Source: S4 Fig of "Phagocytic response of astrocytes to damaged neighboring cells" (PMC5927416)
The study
The authors use a focused short-pulsed laser (800 nm femtosecond or 532 nm nanosecond) to damage or kill one chosen astrocyte or neuron in culture, then film the astrocytes nearby. They use primary cortical cells from embryonic day 12.5 CD1 mice and an established astrocyte line, Ast-1.

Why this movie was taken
It is a close view of an astrocyte next to a single laser-targeted astrocyte. It appears to match Fig 4, where the targeted astrocyte is the one at top right and fine processes link it to its neighbour. The cells are probably primary mouse astrocytes, but the caption does not say. Single panel, phase contrast, 63x oil objective, no fluorescent marker; grey levels show optical phase differences only. The printed clock (h:min:s) runs from 00:00:00 to 02:31:00, about one frame per minute. The exact moment of the laser exposure on this clock is not stated. Scale bar 10 µm.

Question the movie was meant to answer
What, if anything, happens in the neighbouring astrocyte and in the targeted cell after the laser exposure, when, and where?

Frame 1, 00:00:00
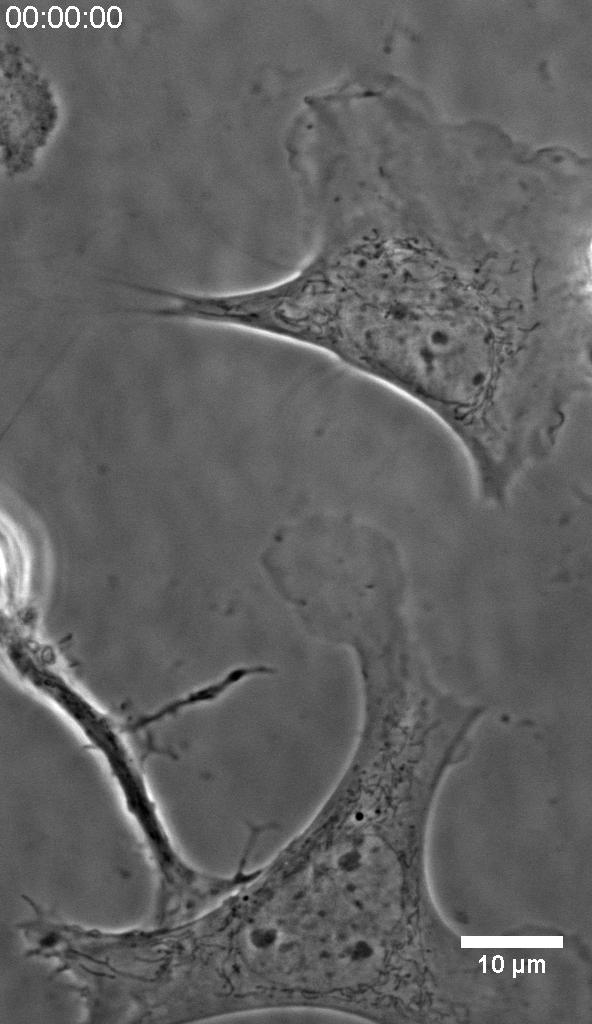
Two well-spread, adherent cells, probably primary mouse astrocytes, sit with a strip of bare substrate between them. One is the presumed laser target and the other is its neighbour. Cells like these hold their shape through a balance: actin polymerization pushes thin lamellae outward, while actomyosin tension pulls the unattached margins into smooth inward arcs between adhesions. Both are visible here. The target has a broad, thin lamella on one side and a tapered, fibre-tipped process on the other, and the neighbour extends a rounded lamella toward the target across concave, taut-looking edges. A third cell, with a thick, phase-bright body and a dark, branched process ending against the neighbour, may be a neuron or a process-bearing glial cell; phase contrast cannot decide.

The experiment asks whether injuring one cell makes the other extend, retract or move. In other work, damaged cells release ATP, and astrocytes respond with calcium signals and changes in motility; neither is measured here.

The target looks intact now: threadlike organelles, probably mitochondria, surround a nucleus with distinct nucleoli, without blebbing or swelling. The neighbour looks equally healthy. This suggests a state before damage, though the laser time is unstated and one frame cannot show whether either lamella is advancing.

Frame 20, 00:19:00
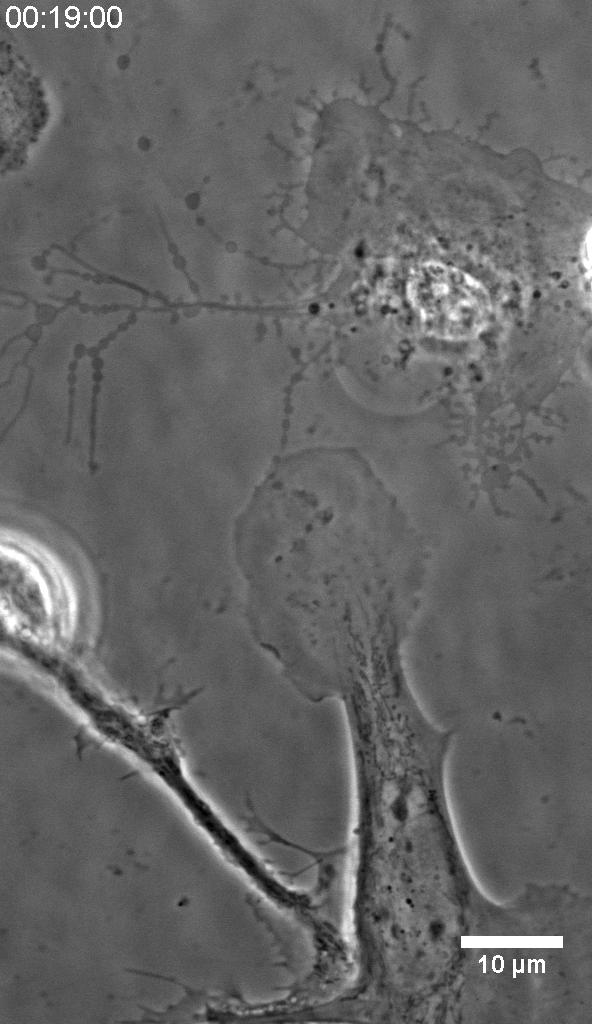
The target cell is fatally injured between 3 and 4 minutes, which confirms the opening state as pre-damage. Within one minute its threadlike mitochondria break into granules and its body collapses from its taut margins; its nucleus turns shrunken and phase-bright by about 11. The thin lamella stays stuck down as a remnant, and a smooth bleb later balloons beside the nucleus. This speed suggests membrane rupture with ion and calcium overload, a necrosis-like death rather than classical apoptosis.

Fine fibres, some crossing ground that looked bare, become visible at collapse and are beaded by 19 minutes. One ends on a dark spot that the neighbour's lamella carried from the start, so this link probably predates the injury. Its branched end lies over the lamella and breaks into granules by about 15.

The neighbour was already advancing. Its front moves about 0.3 µm per minute before the collapse and about 0.35 afterwards, gaining nearly 7 µm by 19 minutes, so death brings no step in speed. A ruffle rises beside the fibre at 6 minutes, the lamella broadens, organelles follow into its base and the opposite flank pulls in. Released ATP or the fibre could steer this, but it began without them. The third cell's side branch shortens; its main process stays attached.

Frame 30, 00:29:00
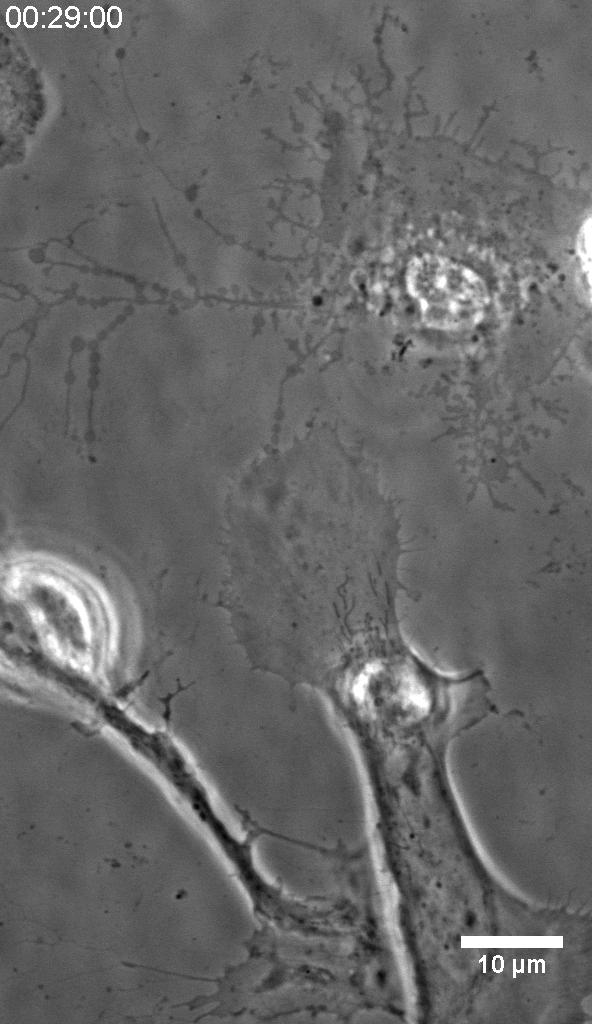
The neighbour is holding its extension toward the dead cell, but the advance has stopped. Its lamella reaches only about 2 µm farther, by 23–24 minutes, then holds and shifts sideways, with fine filopodia or retraction fibres along its margins. The dead cell's beaded fibre meets the tip, and a chain of beads continues over the lamella. When focus rises at 27 minutes the beads stay sharp as the lamella fades, so they probably lie on its upper surface; uptake is possible but not shown.

A rounded, phase-bright cell or cell fragment, about 8 µm across, drifts in at 21–22 minutes and lodges on the neighbour's neck by 24. It is neither a bleb nor a dividing nucleus. By 29 minutes a pointed web projects beside it, either the newcomer spreading or the neighbour protruding.

The neighbour's base shifts away from the third cell, and a thin sheet now spans their junction, suggesting adhesion remodelling under tension. The target stays dead, its lamella fraying into branched residues.

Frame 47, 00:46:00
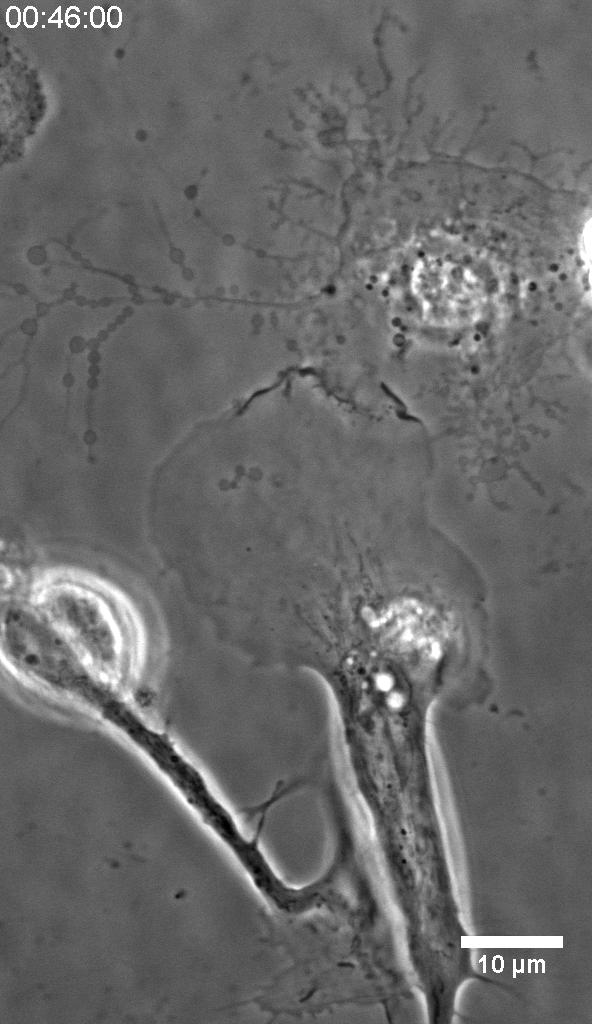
The neighbour resumes its advance after the stall and spreads into a broad, smooth fan against the dead cell's residue. Ruffling restarts between 32 and 35 minutes. The tip gains most of its roughly 6 µm by 38 minutes, then nearly holds while the sides keep spreading from about 17 to 27 µm. Dark folds concentrate on the edge facing the corpse, probably from branched-actin assembly.

The body narrows and its far flank pulls free around 40–43 minutes, suggesting rear contraction. The third cell stays attached, but its side bridge is remodelled into a thin, branched strand.

The sheet overruns the beaded fibre's end, and a cluster of beads lies within its outline by 46 minutes. Small rings and phase-bright globules in the lamella and neck could be macropinosomes or engulfed debris; the body on the neck also turns granular and may be shedding globules. Uptake remains unproven. The web beside it joins the fan, so it was probably the neighbour's own protrusion.

The dead cell's fibres continue to break into isolated beads.

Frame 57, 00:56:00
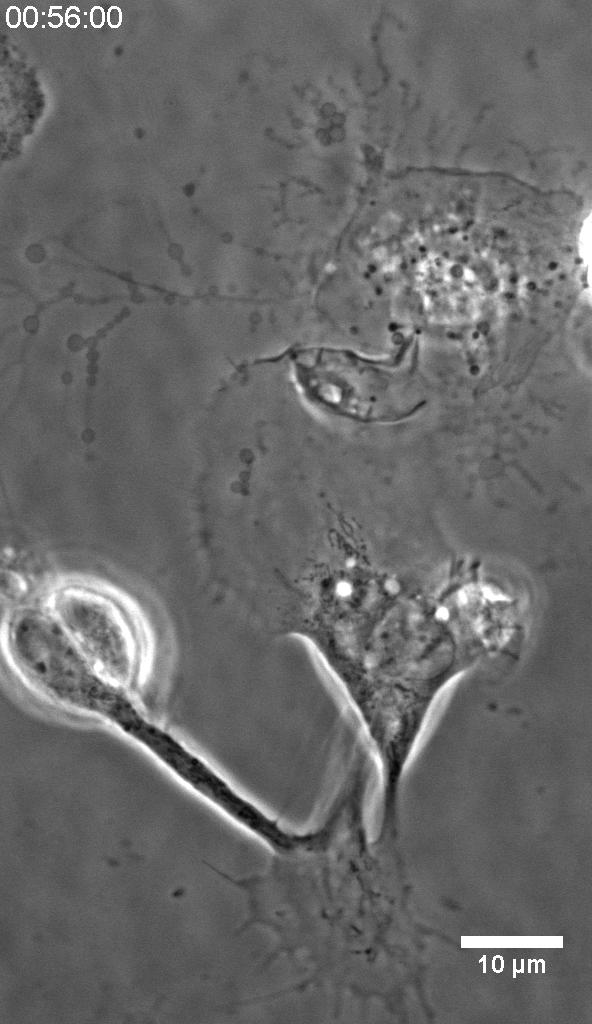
The neighbour has moved from extending a front to hauling its whole body forward. Its trunk, which ran beyond the field at 46 minutes, pinches into a thin tail from 51 minutes, and the taper then shifts about 13 µm forward between 52 and 56, at a nearly steady 3–4 µm per minute. This fits rear detachment driven by actomyosin contraction. An oval body, probably the nucleus, enters the neck, and the rounded newcomer is displaced sideways. The phase-bright globules move forward and separate, so they travel in or on the neighbour.

The fan meanwhile narrows, its outer flank retreating about 5 µm with a scalloped edge. Folds sweep backward from the front near the corpse, and by 56 minutes they form a large curved pocket holding bright inclusions, with one arm touching the corpse's granules. This could be a macropinocytic or phagocytic cup, but neither closure nor ingestion is shown. Nearby corpse residues are thinned or rearranged, perhaps by overlap with the front.

The third cell's side strand disappears, while a branched, spread sheet is exposed where its process meets the departing tail; its ownership is unclear.

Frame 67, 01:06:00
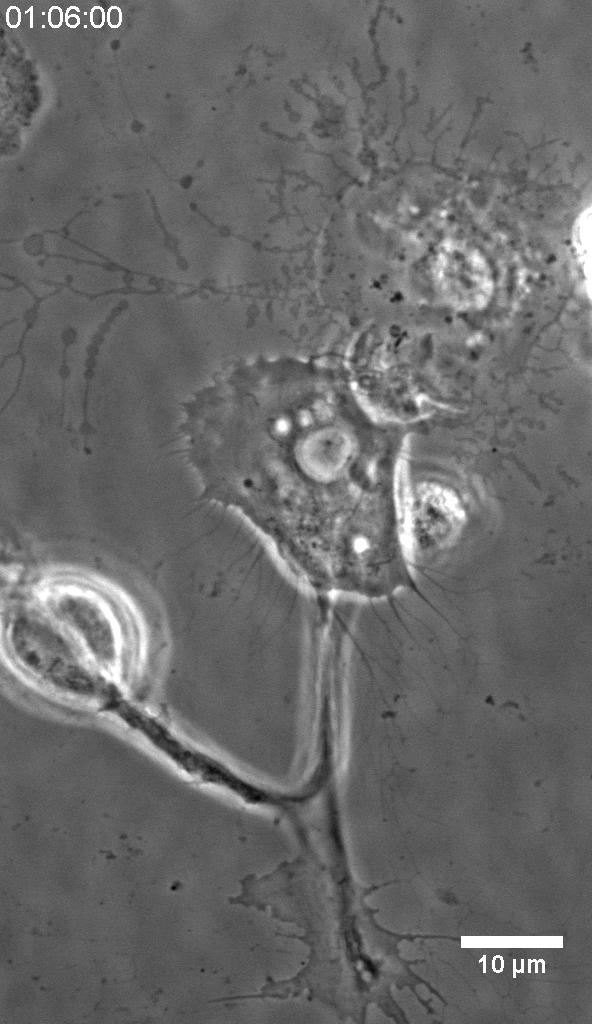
The neighbour completes its whole-body move: the front barely advances while the rear comes forward about 16 µm, some 10 µm of it by 59 minutes before slowing. Rear adhesions are probably releasing under actomyosin tension. Thin retraction fibres fan out behind it, and scalloped, spiked margins mark remaining anchors. The rounded newcomer travels along, so it is attached. A taut strand still tethers the rear to the third cell's process and the branched sheet, which now looks more like a terminal of that process than abandoned neighbour.

The front is also taking material inward. The curved pocket tightens into a ring with bright inclusions by 58–59 minutes. At 61 a large, two-lobed, phase-lucent vacuole lies behind it, and by 62 this is one smooth oval about 5–6 µm long, so two compartments have most likely fused. Ruffles that collide and seal are a known source of macropinosomes (PMC8355319). By 66 the vacuole holds a dark speck and smaller ones surround it. Large-scale uptake is now likely, although the seal is not resolved and the cargo is unknown. A fresh fold forms against the corpse's granules, suggesting another round, while the dead lamella's far edge breaks into branched residue.

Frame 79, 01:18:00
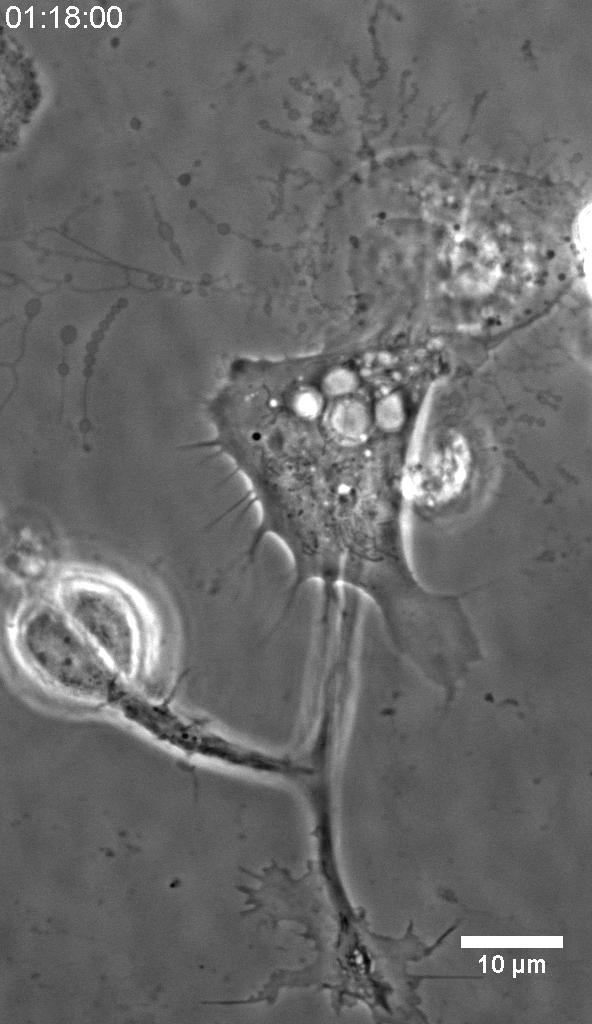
The neighbour has largely stopped travelling and is now processing what its front takes in. The folds against the corpse collapse by 68–70 minutes into a granular cluster at the contact, and behind them the two or three phase-lucent vacuoles become a cluster of large ones. Some widen from about 1.5 to 3 µm, probably by fusion or swelling with fluid, as maturing macropinosomes or phagosomes do. A dark-cored body shifts about 6 µm rearward between 72 and 76 minutes, consistent with inward vesicle transport. Uptake is now very likely, though the cargo remains unidentified.

Polarity is also splitting. The outer flank pulls in, leaving concave arcs between retraction fibres, while a new thin lamella emerges from the rear corner at about 74 minutes and reaches roughly 10 µm by 78, away from the corpse. The tether to the third cell holds.

Around the corpse, a smooth margin replaces much of the branched residue and the dark granules disperse. The neighbour may be sending a thin sheet across it, but a late focus shift makes this uncertain.

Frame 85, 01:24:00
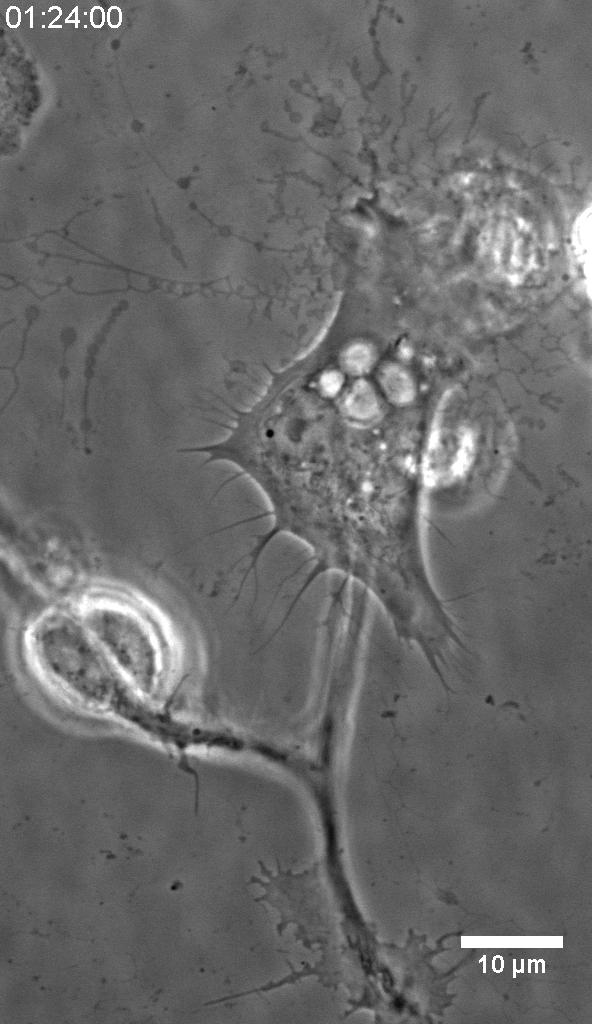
The neighbour has put its drive back into the front facing the corpse. The thin sheet I suspected now looks real: dark folds, probably actin ruffles, rise over the corpse's ground at 79 minutes, gather near its far edge by 80–82, and by 84 a continuous lamella reaches about 15 µm beyond the vacuoles. The sheet's smooth outer rim over the corpse gives way to branched residue, so it probably consolidates as well as spreads. The corpse's bright granular remains shift about 4 µm away and become streaked, as if the sheet were pushing or shearing them; engulfment is not shown.

The competing protrusion fails: the rear-corner lamella narrows into spikes by 82–84, and the outer flank pulls in to a pointed, fibre-anchored corner. This is consistent with the front winning actin and membrane.

Four large vacuoles persist, one widening slightly, while small vesicles near the old contact thin out, perhaps through fusion. Their late dimming is partly focus. The tether to the third cell still holds.

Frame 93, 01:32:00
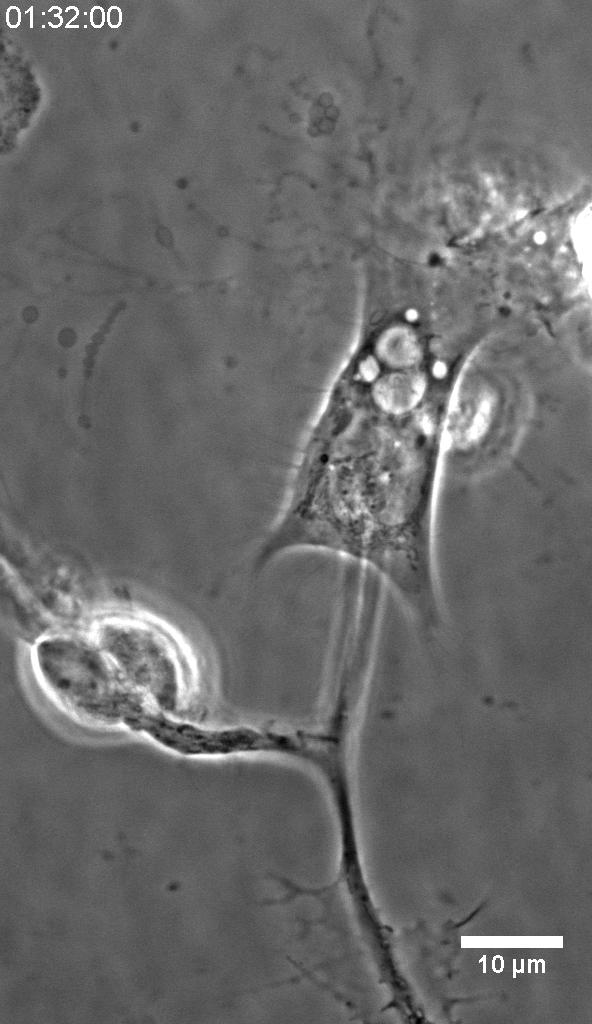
The neighbour is consolidating its uptake compartments while its front works over the dead cell. Two of the four large vacuoles join into a lobed body at 85 minutes and round up by 87, leaving two about 5 µm wide and a smaller one. This directly supports fusion, as in maturing macropinosomes or phagosomes. A tall fold, probably an actin ruffle, sweeps over the corpse from 87 and tightens into a dark strand by 91. The corpse's round outline is lost and its granular remains lie mostly beyond the strand. From 89 minutes a phase-bright globule behind the fold approaches the vacuoles, consistent with inward transport, though its origin is unproven.

The body narrows from about 18 to 13 µm as its outer corner and spikes retract, probably under actomyosin tension. The tether holds, bordering a concave rear.

The third cell's spread terminal sheet also shrinks to branched fibres, starting before the late focus shift, which exaggerates the loss. Pulling through the tether could contribute.

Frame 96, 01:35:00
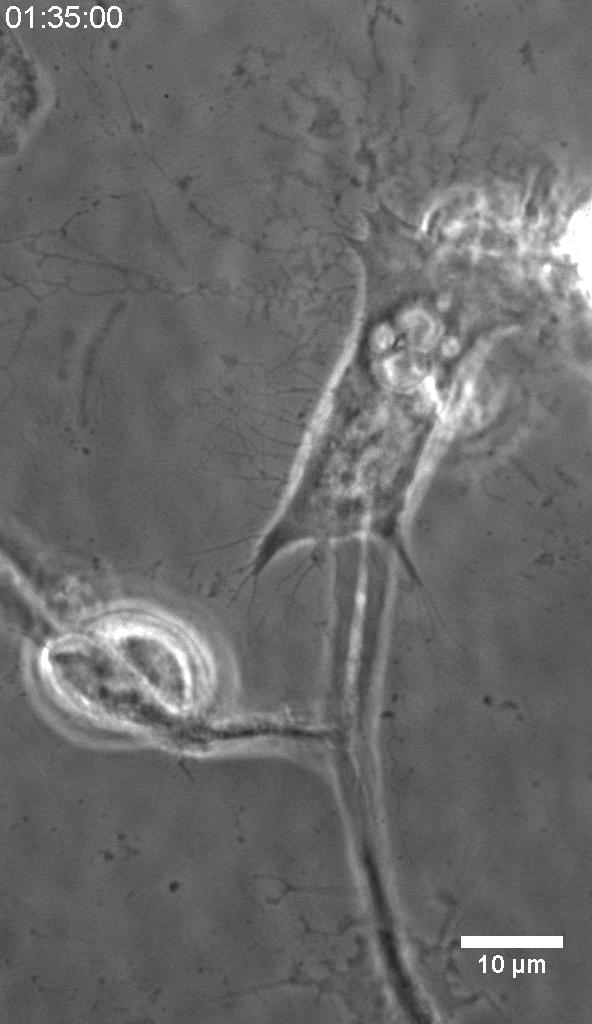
The neighbour keeps its drive at the corpse-facing front and trims its rear. Beside the corpse, the tall fold curls into a looped, arching ruffle at 93–94 minutes. When focus drops toward the substrate at 95 it blurs while basal fibres sharpen, so it stands well above the attachment plane. Branched actin probably supports it, and it could capture fluid or debris, but no closure into a new vacuole is seen.

Behind, the inner rear corner retracts steadily by several micrometres, leaving forked, spiked ends and fine retraction fibres. This fits actomyosin tension pulling against surviving adhesions. The tether to the third cell holds.

The two large vacuoles and the smaller one persist without clear fusion; their altered texture is mostly focus. The lower plane also reveals dense fibres along the outer flank and branched residue around the front, so I probably overstated their earlier loss, including at the third cell's terminal.

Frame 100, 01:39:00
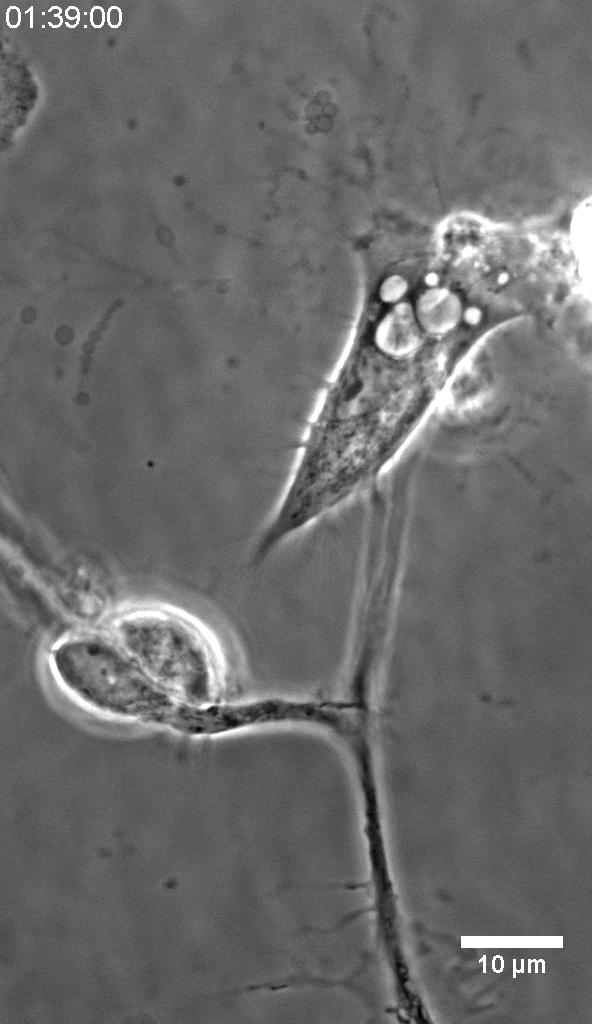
The neighbour collapses its broad, two-cornered rear into a single tail while keeping its front against the corpse. Its inner rear corner pulls in about 4–5 µm, most of it by 96 minutes, while the outer corner barely moves, leaving the body wedge-shaped. Adhesions probably failed on one side under actomyosin tension. The tether holds, and its junction with the third cell's process shifts 2–3 µm toward the neighbour, mostly after 98 minutes, as expected if the neighbour is pulling. The tether stays blurred while both cells are sharp, so it is probably suspended.

At the front, the arching ruffle stands as upright loops along a dark fold until 98 minutes, then is replaced by a compact, granular mound about 5 µm wide at 99. This could be a fold collapsing around debris. A phase-bright globule nearby rounds up and edges inward about 1 µm, possibly a new endocytic vesicle. The large vacuoles stay separate; one becomes pear-shaped, through docking, budding or overlap.

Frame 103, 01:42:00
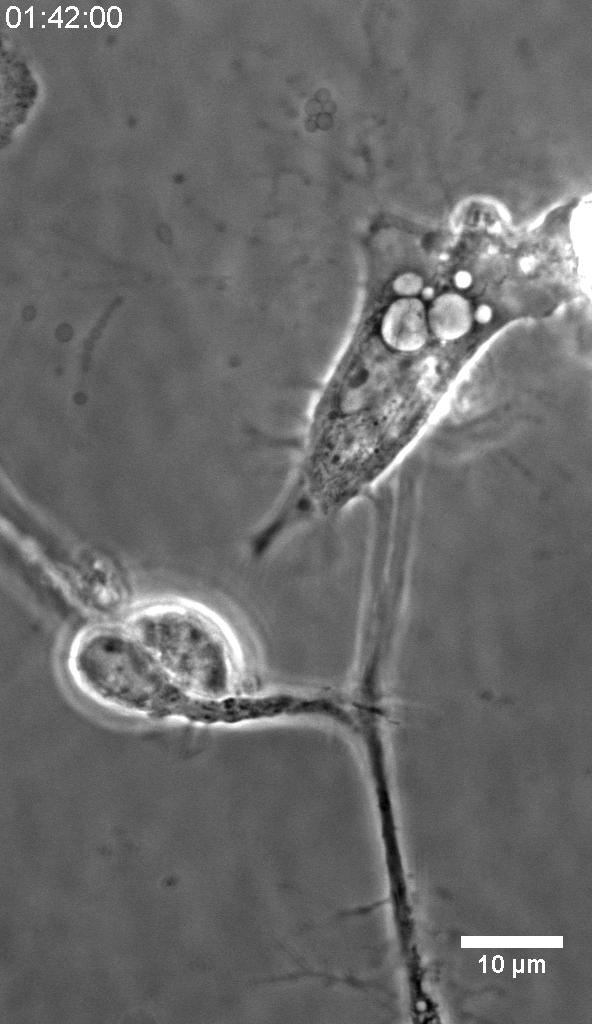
The neighbour is carrying bright globules inward from the corpse while it squeezes cytoplasm out of its rear. A globule that lay over the corpse's ground travels about 4 µm to the vacuole cluster by 102 minutes, some 1.3 µm per minute. Several small ones close to it at 101 are replaced by one larger globule at 102, so they have probably coalesced. This pace fits vesicle transport; the contents are unknown. The large vacuoles remain separate.

The tail tip barely moves, but the wedge behind it pinches by 102 minutes into a thin stalk about 5 µm long, as expected from actomyosin contraction against one persistent adhesion.

A rounded, phase-dark protrusion about 6 µm wide appears at the front's outer corner at 100 minutes and is gone a minute later, either a pressure-driven bleb or a short-lived lamella. The granular mound reopens into arching loops, then becomes a bright-rimmed dome, so ruffling continues there.

The rounded newcomer now overlaps the inner flank, bright granules showing inside the cell outline beside it.

The third cell's body shifts 1–2 µm toward the tether junction, mostly in the last minute. Either traction or its own movement could explain this.

